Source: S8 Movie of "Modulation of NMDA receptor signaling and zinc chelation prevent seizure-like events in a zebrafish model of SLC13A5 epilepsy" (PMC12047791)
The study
SLC13A5 encodes a citrate transporter, and mutations in it cause infantile epilepsy in humans. The authors made CRISPR loss-of-function mutants of both zebrafish paralogs, slc13a5a (5a) and slc13a5b (5b), and test whether NMDA receptor signalling and zinc are involved in their phenotypes.

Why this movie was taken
It is one of a set of live recordings comparing differently treated double mutants. This one shows the midbrain of a 3 dpf 5a−/−;5b−/− larva kept for 2 hours before imaging in 50 μM memantine, an NMDA receptor antagonist. Neurons carry Tg(elavl3:Hsa.H2B-GCaMP6s), a neuron-specific calcium sensor (green, brighter when calcium rises; the H2B tag places it in nuclei). The larva was immobilized with α-bungarotoxin and tricaine, embedded in agarose and raised in PTU to prevent pigment. Single confocal plane, 10X objective, one panel. Acquisition was at 9.6 frames per second for about 5 min; the file has 360 frames and the caption says 1,000 fps, so the real time per file frame is uncertain. No clock or scale bar is visible.

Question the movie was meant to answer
How often and how strongly does calcium change in individual midbrain neurons of a double mutant given memantine?

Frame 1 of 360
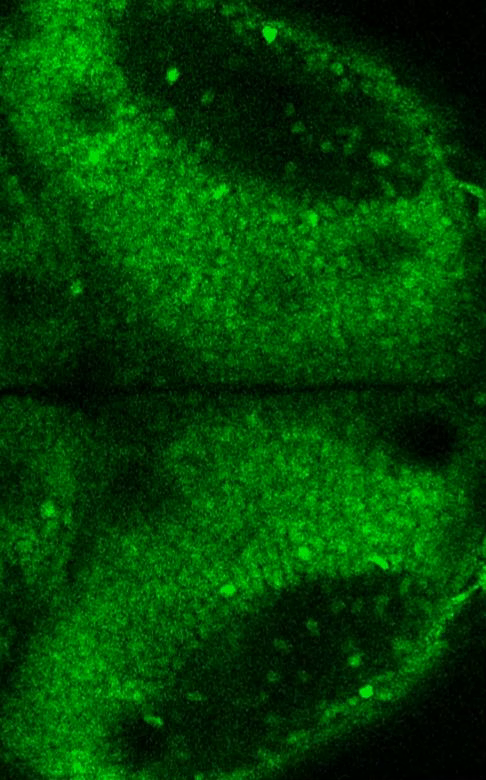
The midbrain here is mostly optic tectum, its two lobes separated by the dark midline. In each lobe the tectal neurons pack their cell bodies into a deep periventricular layer, the broad granular band, and send processes outward into the neuropil, where they receive retinal and other inputs. Because H2B-GCaMP6s sits in nuclei, that synapse-rich neuropil appears as a dark oval with only scattered nuclei, probably superficial interneurons, and a thin cellular rim.

When a neuron fires, calcium enters through voltage-gated channels and NMDA receptors and spreads to the nucleus, so the sensor reports bursts as slow, smoothed rises. SLC13A5 normally imports citrate. Losing both paralogs could leave citrate outside cells, where it can bind zinc, a natural brake on NMDA receptors; that is the hypothesis at stake. Memantine blocks open NMDA channels, so if those receptors drive excess activity, calcium events should be fewer or smaller than in untreated mutants.

Most periventricular nuclei now sit at a similar, modest level, while a few isolated ones stand out in the layer, along its border and within the neuropil. These may be active neurons or simply strong expressers; one frame cannot separate them. Nothing here suggests a tectum-wide discharge at this instant, though tricaine may also dampen firing.

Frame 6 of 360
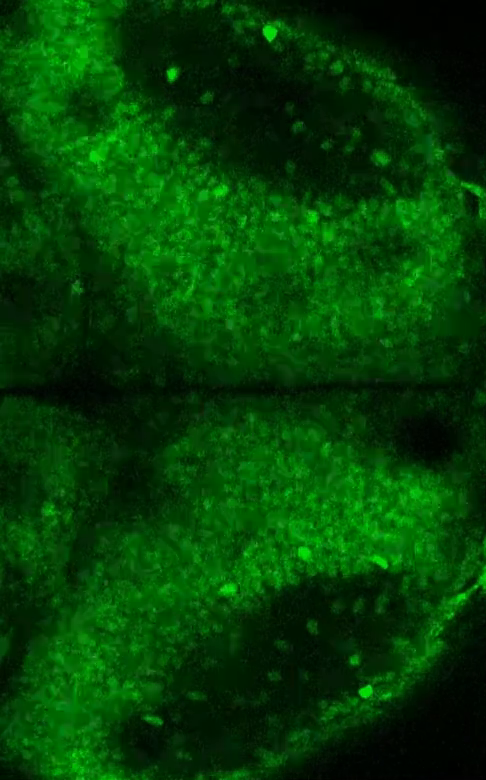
One periventricular neuron is having a calcium rise. Its nucleus lies one cell deeper than the brightest nucleus on the neuropil border of one lobe. It is inconspicuous at frame 1, stands out by frame 5, and at frame 6 is about 60% brighter, relative to its neighbours, than at the start. A change this fast, limited to one nucleus while its neighbours hold, is what a short burst of firing should give as calcium entering the cell body spreads into the nucleus. Focus shift would have changed the neighbours too.

The other bright nuclei, in the neuropil, on its border and at the outer rim, stay bright. Their centres sit close to the recording's brightness ceiling, so their steadiness says little about firing: a further calcium rise would be clipped. The grain of the layer changes between frames through compression and should not be read as activity.

The two lobes share no rise, so this is a solitary cell firing, not a discharge. Memantine leaves AMPA receptors and voltage-gated calcium channels working, so isolated firing under the drug is no surprise.

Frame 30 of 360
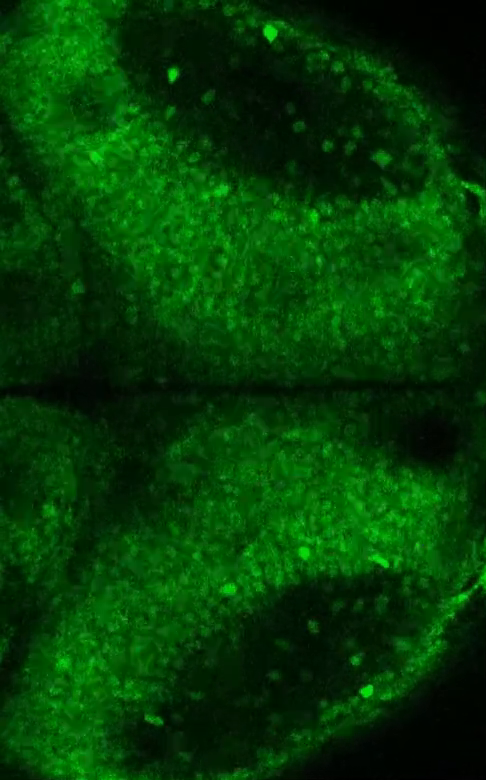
The neuron that fired at the start clears its calcium. Its nucleus loses half of its rise within about five frames of the peak and matches its neighbours by about frame 15, which completes a rise and decay and makes it a true transient. The decay also bears on the time base. Nuclear GCaMP6s typically takes 3.5 to 4.1 seconds to decay (PMC8154985). Five frames would be only half a second at the acquisition rate, too fast for this sensor, but about 4 seconds if the file keeps every eighth frame of the five-minute session. The longer estimate, about 0.8 seconds per frame, is therefore likelier.

In the other lobe a second neuron begins to rise around frame 24. It lies in the periventricular layer toward the end where the lobes diverge, and by frame 30 its nucleus is about a third brighter than shortly before. This cell is far from the first and rises later, so one did not simply recruit the other.

The tissue as a whole loses about a tenth of its brightness over these first frames, probably through bleaching, so a bright border nucleus that looks weaker need not be losing calcium. Neither lobe shows a shared wave.

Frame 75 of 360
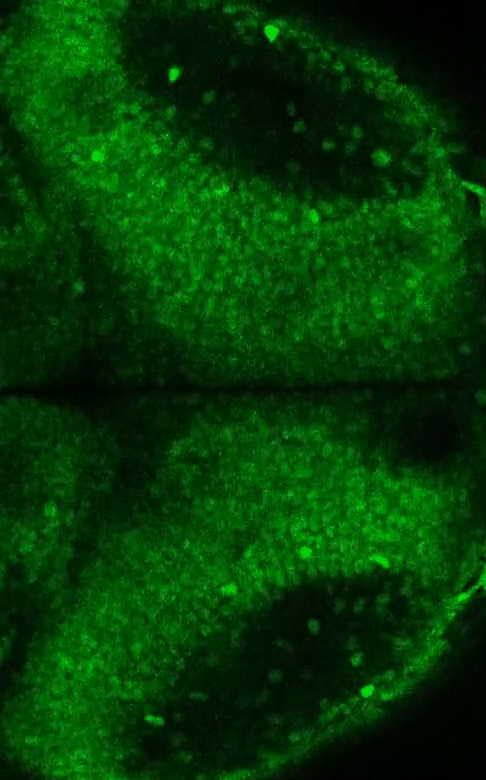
Three periventricular neurons fire in turn. The one already rising toward the diverging end of its lobe peaks near frame 34 and then falls to a lower shoulder that lasts most of the interval, as continued firing after the first burst would produce. A second, in the same lobe near the medial edge of the layer, makes a small rise near frame 28 and a larger one at frame 40, then is back to its surroundings by about frame 55. A third, across the midline in the other lobe, rises from about frame 33, stays up to frame 47 and is down by frame 55. Each reaches roughly 35 to 50% above its local level, and only the single nucleus changes.

Their peaks are spread over about 13 frames, roughly 11 seconds on the likelier time estimate, and the cells are far apart, so they look like separate bursts that happen to crowd together. A loose shared drive cannot be excluded with three cells, but no wave crosses either lobe.

The distinct nucleus in the deep layer at the end of one lobe does not change its level across these frames. It is a steadily bright cell, not a rising one. Sparse, unsynchronized firing fits NMDA receptor block without proving it.

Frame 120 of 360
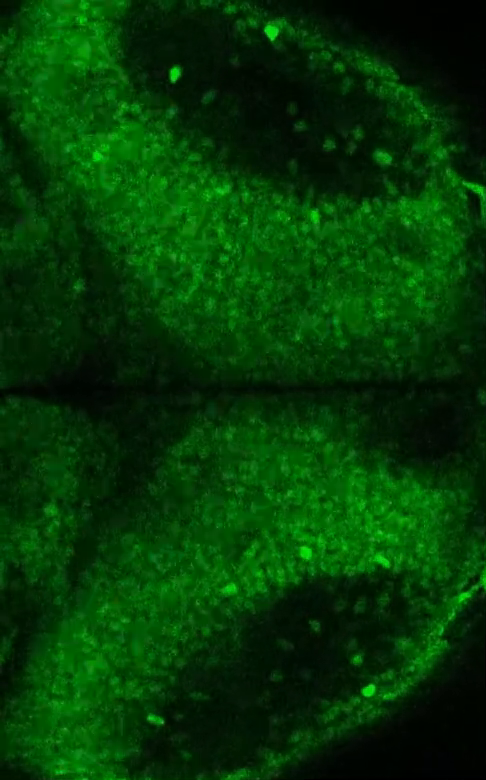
The tectal neurons fall quiet. The last of the earlier burst calcium drains from the neuron near the diverging end of its lobe by about frame 100, and no new periventricular nucleus makes a clear rise and decay. The only hint of activity is faint and lies outside the tectal lobes: one nucleus in the adjoining brain tissue beside the midline brightens by about a quarter between frames 105 and 116 and fades again, too weak to count with confidence.

A pause this long, about 37 seconds on the likelier time estimate, after several cells fired in the previous interval shows that those bursts set off no continuing activity. With NMDA receptors blocked, the slow synaptic current that normally outlasts each input and helps carry excitation from cell to cell would be reduced, so this is a plausible reason. Low spontaneous activity or tricaine could give the same pause.

The distinct nucleus in the deep layer keeps its level. Its apparent dips at frames 90 and 120 fall in smoothed frames, since compression makes alternate frames sharper and softer, so they do not report calcium leaving the cell.

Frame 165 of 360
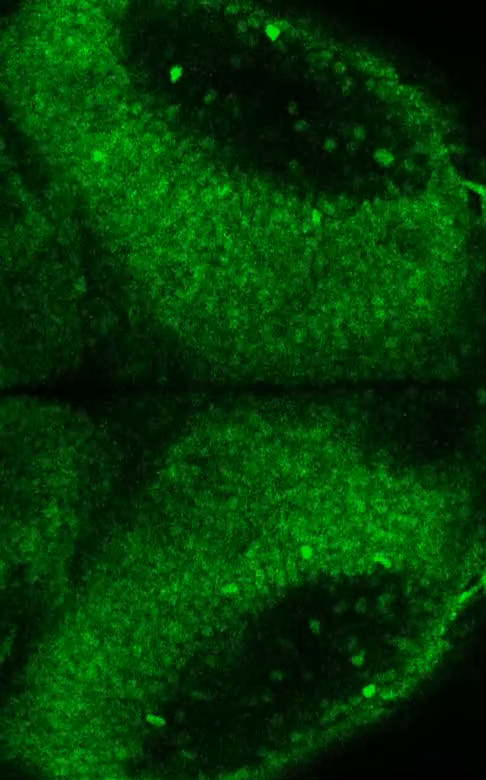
A neuron at the inner edge of one lobe, near where the lobes diverge, takes up calcium strongly. Its nucleus creeps up slightly from about frame 100, then climbs quickly from about frame 149, and by frame 165 it is some 60% above its earlier level and still high. The fast step suggests a burst, and the small climb before it may be weaker firing that leads into it. This edge of the tissue is slowly drifting through the focal plane, but drift is gradual and would not produce the quick step in one nucleus.

In the other lobe a neuron near the neuropil border makes a smaller, brief rise, peaking near frame 150 at about 20% and gone by about frame 160. The two cells rise at nearly the same time, but in opposite lobes and without any neighbours joining, so chance is the simplest reading.

In other work, tectal neurons fire spontaneously in small assemblies from at least 4 dpf (PMC8075578). Here each rise stays within one resolvable nucleus. Memantine enters only open NMDA channels, so it would act most at busy synapses and could limit the recruitment of neighbours, but this movie alone cannot show that it does.

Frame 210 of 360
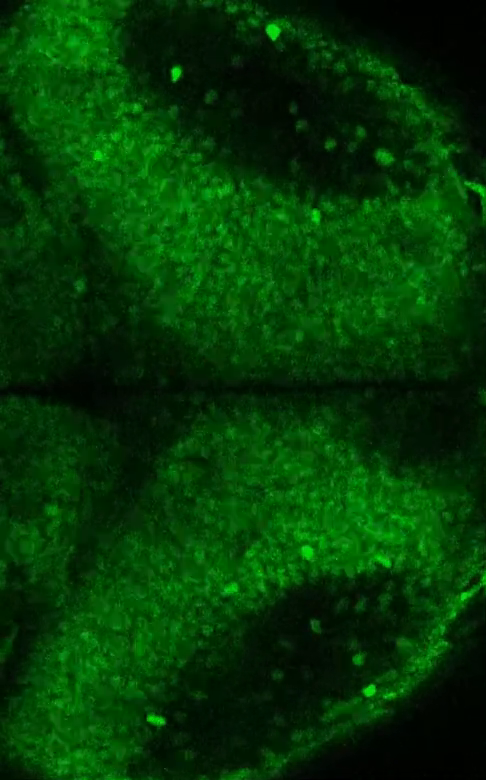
The neuron at the inner edge of its lobe holds raised calcium for most of this interval. Its nucleus peaks near frame 168 and then declines slowly, keeping about half of its rise at frame 210. That takes some 45 frames, about 40 seconds on the likelier time estimate, roughly ten times the sensor's own decay, so the slowness belongs to the cell: probably continued firing, or slow pumping of calcium out of a heavily loaded cell. Slow focal drift along this edge may stretch the decline a little.

Its long activity recruits no one visible. The nuclei beside it and the rest of both lobes show no clear rise, so strong calcium in one neuron does not spread through the layer. This is the kind of containment expected if recurrent excitation through NMDA receptors is weak, though one cell is thin evidence.

The bright nuclei in the neuropil, on its border and at the rim remain bright. Histone-tethered GCaMP turns over slowly, so strong expression is a sufficient explanation. Because several of them sit near the recording's brightness ceiling, firing in these cells could pass unseen. Across the tectum the general level is steady, with no sign of calcium building up in the population.

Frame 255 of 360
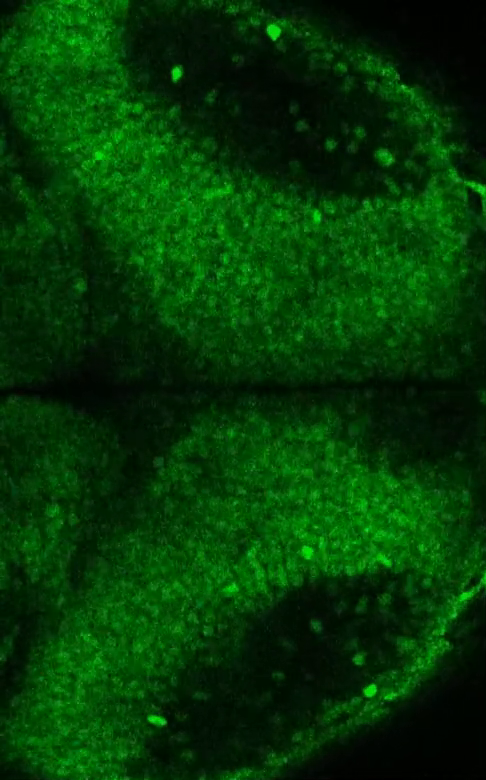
Activity returns to one lobe. A neuron within its periventricular layer steps up at frames 221 to 225, to about 35 to 40% above its local level, and stays high through frame 255, as sustained firing would do. Within the same few frames a bright nucleus at the outer rim of that lobe also brightens and is back down by about frame 250. Its centre is already near the recording's ceiling, so the rise shows mainly as a brighter margin. This shows that at least one of the long-bright cells can still signal. The two cells lie far apart, so a shared input is possible, but two coincident rises may also be chance.

Towards frame 240 a third neuron starts to climb, at the inner edge of this lobe, one or two cells from the neuron that has been slowly losing calcium since frame 168. By frame 255 it is about 40% brighter than before. Neighbours firing one after the other could reflect a local connection, yet the delay is tens of seconds, far longer than a synapse needs, so direct recruitment is unlikely.

The elongated patch near the neuropil border of the other lobe does not change its level and reports no event. Memantine would spare such firing, since AMPA receptors and voltage-gated channels still work. The opposite lobe shows no matching rise.

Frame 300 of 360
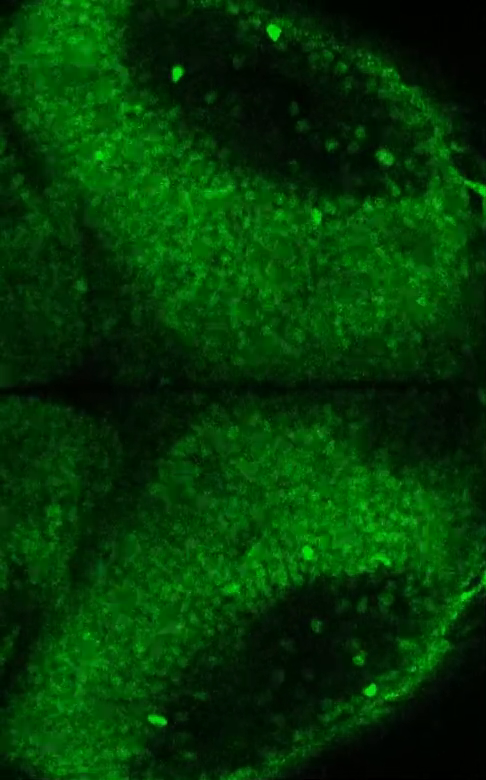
Three neurons in one lobe are at different stages of a calcium event. The cell at the inner edge peaks near frame 264, some 70% above its earlier level, loses half of that in about 13 frames and is back to its surroundings by about frame 290. The cell that had stayed high since frame 225 falls to its old level by about frame 285, so its raised calcium lasted roughly 60 frames, about 50 seconds on the likelier estimate. A third, between them in the periventricular layer, then rises within about five frames from frame 287, peaks at frame 292 about 70% up, and has lost half of it by frame 300.

The fast cell shows what a short burst looks like through this sensor, and the slow ones show that other neurons fire, or stay loaded with calcium, for much longer. They rise at separate times and the tissue around each does not follow, so the lobe is active in single cells without a shared discharge.

These signals describe nuclei only. NMDA receptors sit mainly at dendritic synapses in the neuropil, where weak input can raise calcium without reaching the nucleus, so memantine's direct effect there is hidden. The elongated patch by the neuropil border of the other lobe keeps its level.

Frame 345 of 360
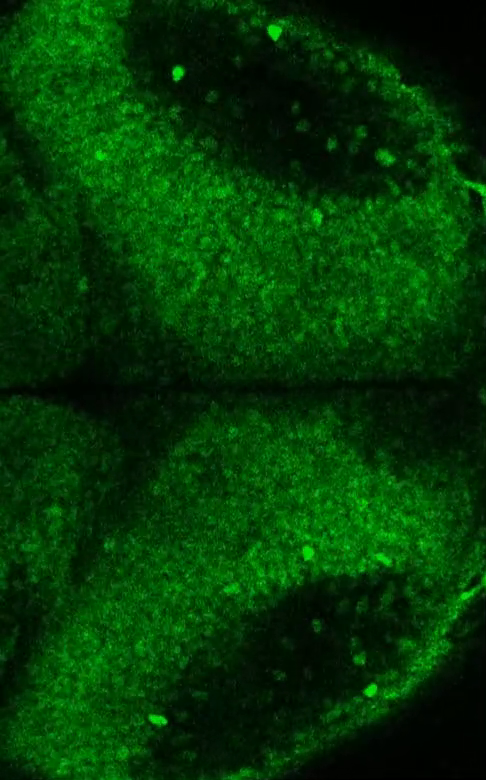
One neuron finishes its event and, after a quiet stretch, another begins. The periventricular cell that peaked at frame 292 is level with its neighbours by about frame 310, giving a complete rise and decay within some 25 frames, about 20 seconds on the likelier estimate. For the next thirty frames no nucleus makes a clear rise. Then a neuron at the inner edge of the same lobe, facing the gap to the adjoining brain tissue, climbs from about frame 340 and is near its peak at frame 345, about 70% above its local level. Only that nucleus changes, and the opposite lobe stays level.

Tricaine blocks voltage-gated sodium channels and could thin out such events, but these neurons plainly can still produce calcium transients in it. In other work tricaine left activity in the tectum of 4 dpf larvae without a significant fall, while the forebrain lost much of it (PMC11458748). That makes tricaine alone a weaker explanation for sparse tectal activity, though dose and age may differ here.

The elongated patch near the neuropil border of the other lobe shows no rise or decay. The long-bright nuclei stay bright, with several too close to the recording's ceiling to report a further increase.

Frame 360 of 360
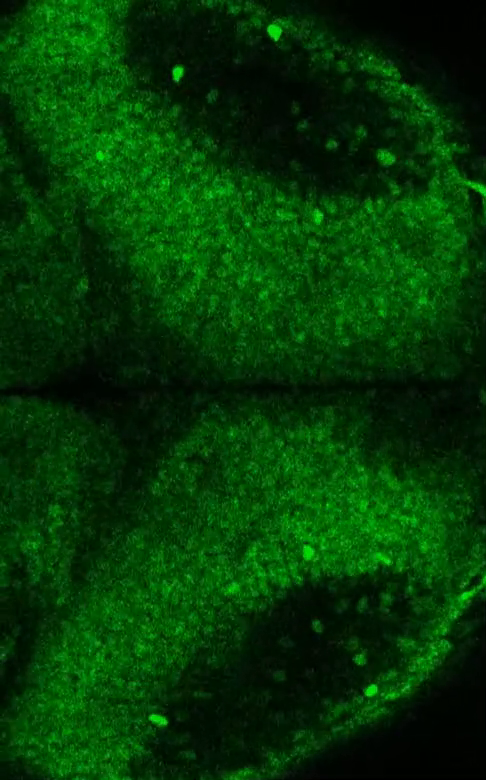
The last active neuron lets its calcium fall as the recording ends. The nucleus at the inner edge of the lobe loses half of its rise within about eight frames of frame 345 and is nearly back to its surroundings by frame 360. Eight frames would be less than a second at the acquisition rate, again faster than nuclear GCaMP6s can decay, but about 7 seconds on the longer estimate, which suits a short burst. So the evidence favours a file that spans the full five minutes.

Across the movie, then, this memantine-treated double mutant is not silent. Scattered tectal neurons fire singly, some in bursts of seconds and a few for tens of seconds, and neither lobe discharges together. The general level of nuclear calcium returns to baseline after each event, so pumps and exchangers keep pace with entry.

If lost citrate transport frees NMDA receptors from zinc, memantine would block the excess current downstream while leaving citrate and zinc as they are, and the firing that remains would run on AMPA receptors and voltage-gated channels. Sparse, uncoordinated activity fits that, but whether it is sparser than in untreated mutants has to be judged against them.

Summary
Tectal neurons pack their nuclei into the periventricular layer and receive input in the neuropil. Firing admits calcium, which reaches nuclear GCaMP6s as smoothed rises. Memantine blocks open NMDA channels, so it should remove one calcium route and weaken recurrent excitation, leaving AMPA-driven firing possible.

The movie shows sparse firing in single cells. Nine periventricular neurons make a clear rise and fall, peaking near frames 6, 34, 40, 47, 168, 225, 264, 292 and 345, seven of them in one lobe. Each changes by about 35 to 70% relative to its surroundings. Some are brief, losing half their rise in five to eight frames; two stay high for some 50 frames or more. A weaker rise near frame 150 and one in a bright rim nucleus near frame 226 are probably real too. No discharge is shared by a lobe or by both.

The frame interval is probably about 0.8 seconds. Nuclear GCaMP6s decays in 3.5 to 4.1 seconds (PMC8154985), so half-decays of five to eight frames are too fast for the acquisition rate but suit a file that keeps every eighth frame of five minutes.

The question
The movie answers partly. Individual neurons fire rarely: about nine clear events in a plane with many hundreds of nuclei, probably over five minutes, and most cells show none. Strength is moderate, but out-of-focus light from packed neighbours dilutes it, and rises of about 30% or less are easily missed.

By one identical criterion for short rises, applied to all but the first and last seconds of the recordings, this larva gives 7 events, the vehicle and control-morpholino mutant 16, the wild type 11 and the untreated mutant 32. This direction fits memantine reducing mutant activity. These are single larvae with different sensor brightness and focal planes, so the comparison is not a test. Tricaine alone is a weaker explanation, since it did not significantly reduce tectal activity in 4 dpf larvae (PMC11458748), though dose and age may differ.

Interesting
1. Some neurons keep calcium high for far longer than the sensor's decay: one at the inner edge of a lobe steps up near frame 149 and still holds half its rise at frame 210, and another stays up from frame 225 to about 280. Sustained firing is likeliest; slow calcium clearance is possible, and a mutant with altered citrate metabolism could have less energy for pumps, which is speculative. Voltage imaging or electrophysiology in the same cells, with siblings, would separate them.

2. Many nuclei in the neuropil, on its border and at the rim stay bright throughout, but several sit near the recording's brightness ceiling, so firing in them could be hidden. Strong expression is likeliest. A border nucleus also fades slowly while one at the end of that lobe's neuropil brightens by about 70% (frames 1, 75, 300), as a dark gap near the midline fills in, so slow focal drift probably explains such changes. A lower detector gain and a red nuclear reference would test both.

3. The periventricular signal weakens toward the midline in both lobes, and several active cells lie along the medial and inner edges. In other work, tectal progenitors form a crescent from the dorso-medial to the caudo-lateral margin (PMC6477100), so these may be young neurons that fire spontaneously. I am unsure, because depth and curvature could dim the margin and single rises are easier to see against a dim background. PCNA or Sox2 staining with elavl3, in mutants and siblings, would test it.

